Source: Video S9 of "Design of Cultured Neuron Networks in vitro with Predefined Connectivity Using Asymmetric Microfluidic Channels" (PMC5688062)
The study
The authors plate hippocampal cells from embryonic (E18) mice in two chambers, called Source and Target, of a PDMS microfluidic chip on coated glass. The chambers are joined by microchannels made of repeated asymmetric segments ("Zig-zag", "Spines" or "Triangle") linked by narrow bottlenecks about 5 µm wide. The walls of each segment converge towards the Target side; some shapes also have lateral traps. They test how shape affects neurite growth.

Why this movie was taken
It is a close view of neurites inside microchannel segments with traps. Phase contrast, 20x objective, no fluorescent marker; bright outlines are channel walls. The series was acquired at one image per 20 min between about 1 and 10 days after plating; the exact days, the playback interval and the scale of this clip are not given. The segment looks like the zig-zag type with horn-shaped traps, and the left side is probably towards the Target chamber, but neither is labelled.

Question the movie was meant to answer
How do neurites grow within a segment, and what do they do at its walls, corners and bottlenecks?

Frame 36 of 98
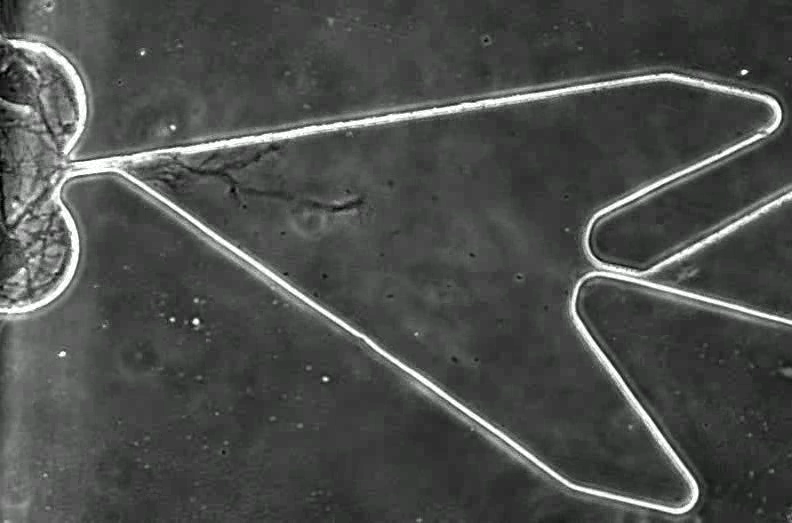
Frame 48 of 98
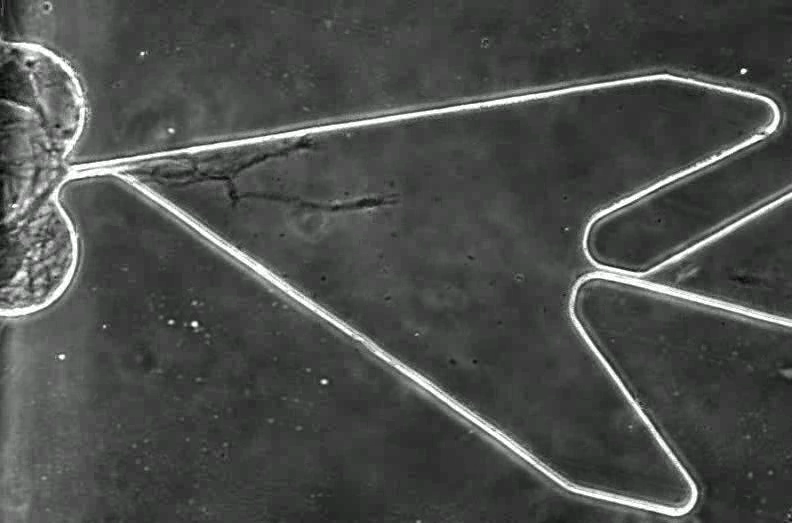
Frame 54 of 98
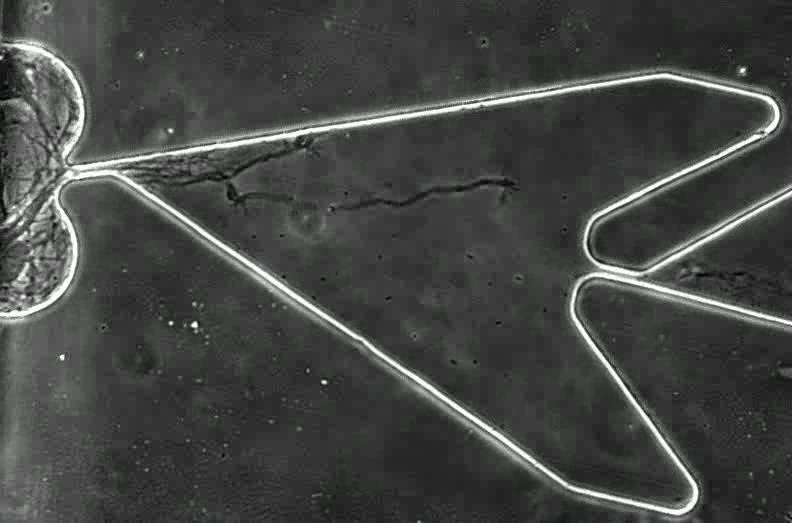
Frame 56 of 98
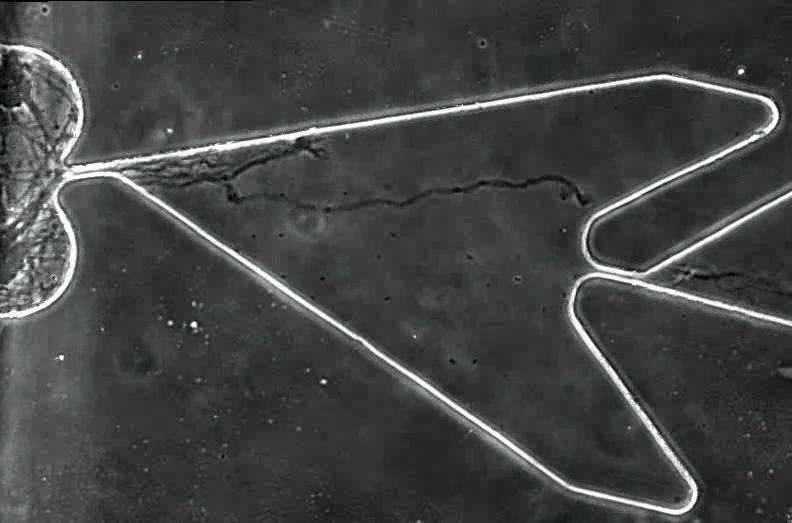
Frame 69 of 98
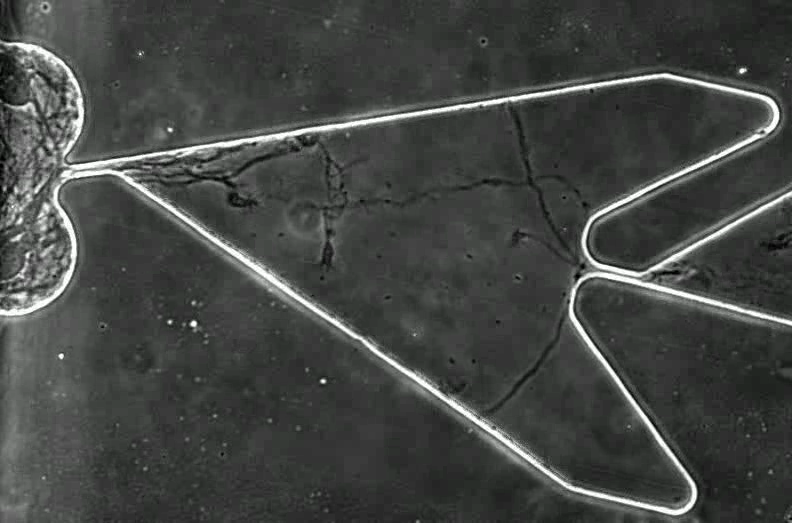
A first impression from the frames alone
Sharp turn toward the far bottleneck region before visible wall contact. Frames: the shaft heads toward the inner wall of the upper trap at 54, then bends down at 56, ending short of the rounded corner. At the same time neurites are close behind the opposite bottleneck. Inference: a diffusible cue leaking through the bottleneck, contact by unseen filopodia, or local coating differences could have steered it. Growth cones do respond to gradients and to filopodial contact. If a cue leaks through a 5 µm opening, approaching neurites could attract reverse growth and work against the channel's selectivity.

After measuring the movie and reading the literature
Growing axon bends as it nears a wall
One nerve fibre growing backward across an open chamber bent by about 70 degrees shortly before reaching a nearby wall; its aim does not clearly single out the opening beyond, and two other fibres in the same chamber bent as sharply, so this single event is no evidence that a signal leaks through the opening.

The tests that would decide the cause, many approaches with and without neurites behind the bottleneck and imaging of filopodia at the wall, cannot be run on these movies. What follows concerns one bend of one axon.

A single axon grows backward from the Target side across the open floor of a large zig-zag segment and, over frames 55 to 57, bends downward by 68-74 degrees near the rounded corner of the upper trap. The bend is real: it is present on successive frames with little drift and also in Video S2. S2 is not a repeat; S9 is a mirrored close view of the same recording. The two independent movies opened, S10 and S1, offered no matching event.

'Towards the far bottleneck' is only coarsely right. At frame 55 the tip pointed away from it. After bending, the smoothed heading was -56 to -58 degrees, with the nearest wall at -45 to -51 and the bottleneck at -91 to -96. Smoothing flattens the last stretch, however; by eye it points at about -67 degrees, so the aim leans to the wall without excluding the bottleneck. 'Before visible wall contact' holds for the start of the bend, 23-25 µm from the halo, and the tip was at the halo by frame 57. Filopodial contact can be neither shown nor ruled out, and that distance is long for it.

Source neurites had indeed arrived roughly 40 µm behind the mouth, which fits the first reader's idea. But growth cones bend here anyway: of three other traceable neurites in this segment, two bent more, by 131-136 degrees far from the bottleneck and by 82-88 degrees while growing away from it, and one less, by 39-46 degrees. These were hand-picked, later in time, and one was approaching another axon, so they show that such bends occur, not how often. In S10, backward neurites reach the bottleneck side with no Source bundle visible directly behind it, an unscored, weak counter-example.

The movie jumps between frames 53 and 54 and between 57 and 58, so the crossing neurite seen from frame 58 cannot be linked to the bend.

The authors present this movie as an axon that changes direction by up to 180 degrees, and Fig. 3C shows the same channel. They do not measure aim or wall distance in what I read. Following and turning at PDMS walls is well described. I conclude that this is most likely ordinary wandering ending at a wall, already covered in general terms by the paper; a leaking cue is not excluded but not supported.

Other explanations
(1) Diffusible cue through the bottleneck, about 10%. For: the Source front had arrived about 40 µm behind the mouth, advancing across the f53-54 gap just before the bend; the bend is to the bottleneck side; it begins before visible contact. Against: n=1; the step just before went the other way; aim leans to the wall; in S10 backward neurites reached the bottleneck side with no Source bundle visible directly behind (by eye, unscored).
(2) Local coating or adhered speck, about 10%. The shaft curves around a speck at (565,197) that looks darker at f56. Against: similar specks lie outside the channel; compression limits the detail.
(3) Contact with an unseen thin neurite from the Source side, about 10%. A crossing neurite is complete at f58. Against: none visible at f54-57; f57->58 is a time gap.
(4) Splice or drift making the bend: rejected, f55-57 are continuous and drift is <=0.5 px.

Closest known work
Nearest opened: PMC5688062 (source), turns up to 180° stated for this movie; left over are only the wall distance and aim of one bend.
PMC11497309 (opened, passages): axons in PDMS channels follow edges, avoid turns over 90°, and some curve at and obstruct tunnel entrances; no pre-contact turn measured.
PMC13174506 (opened, passages): asymmetric microchannels route organoid axons by edge guidance without molecular cues; no single growth-cone turn.
PMC10993768 (opened, passages): neurite turning on angled topographical features; grooves and sensory neurons.
PMC3765352 (abstract only): hippocampal filopodia crawl over low PDMS lines within minutes.
PMC6445017 (abstract only): hippocampal axon guidance in controlled gradients; the kind of test rival 1 needs.

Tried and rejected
S2 as replicate: same recording mirrored (template match in a check gave only 0.52, so the r=0.85 change profile and matching frames carry this). Automatic Source-front tracking: caught debris. First control traces overshot and were redone for two neurites; a further one ('loop77', 48 deg) left its neurite and was discarded. Axon along the trap wall after f57: hidden in the halo, undecidable. S1: Target segment already too full to isolate a growth cone. Speed: not interpreted, frame spacing uncertain.

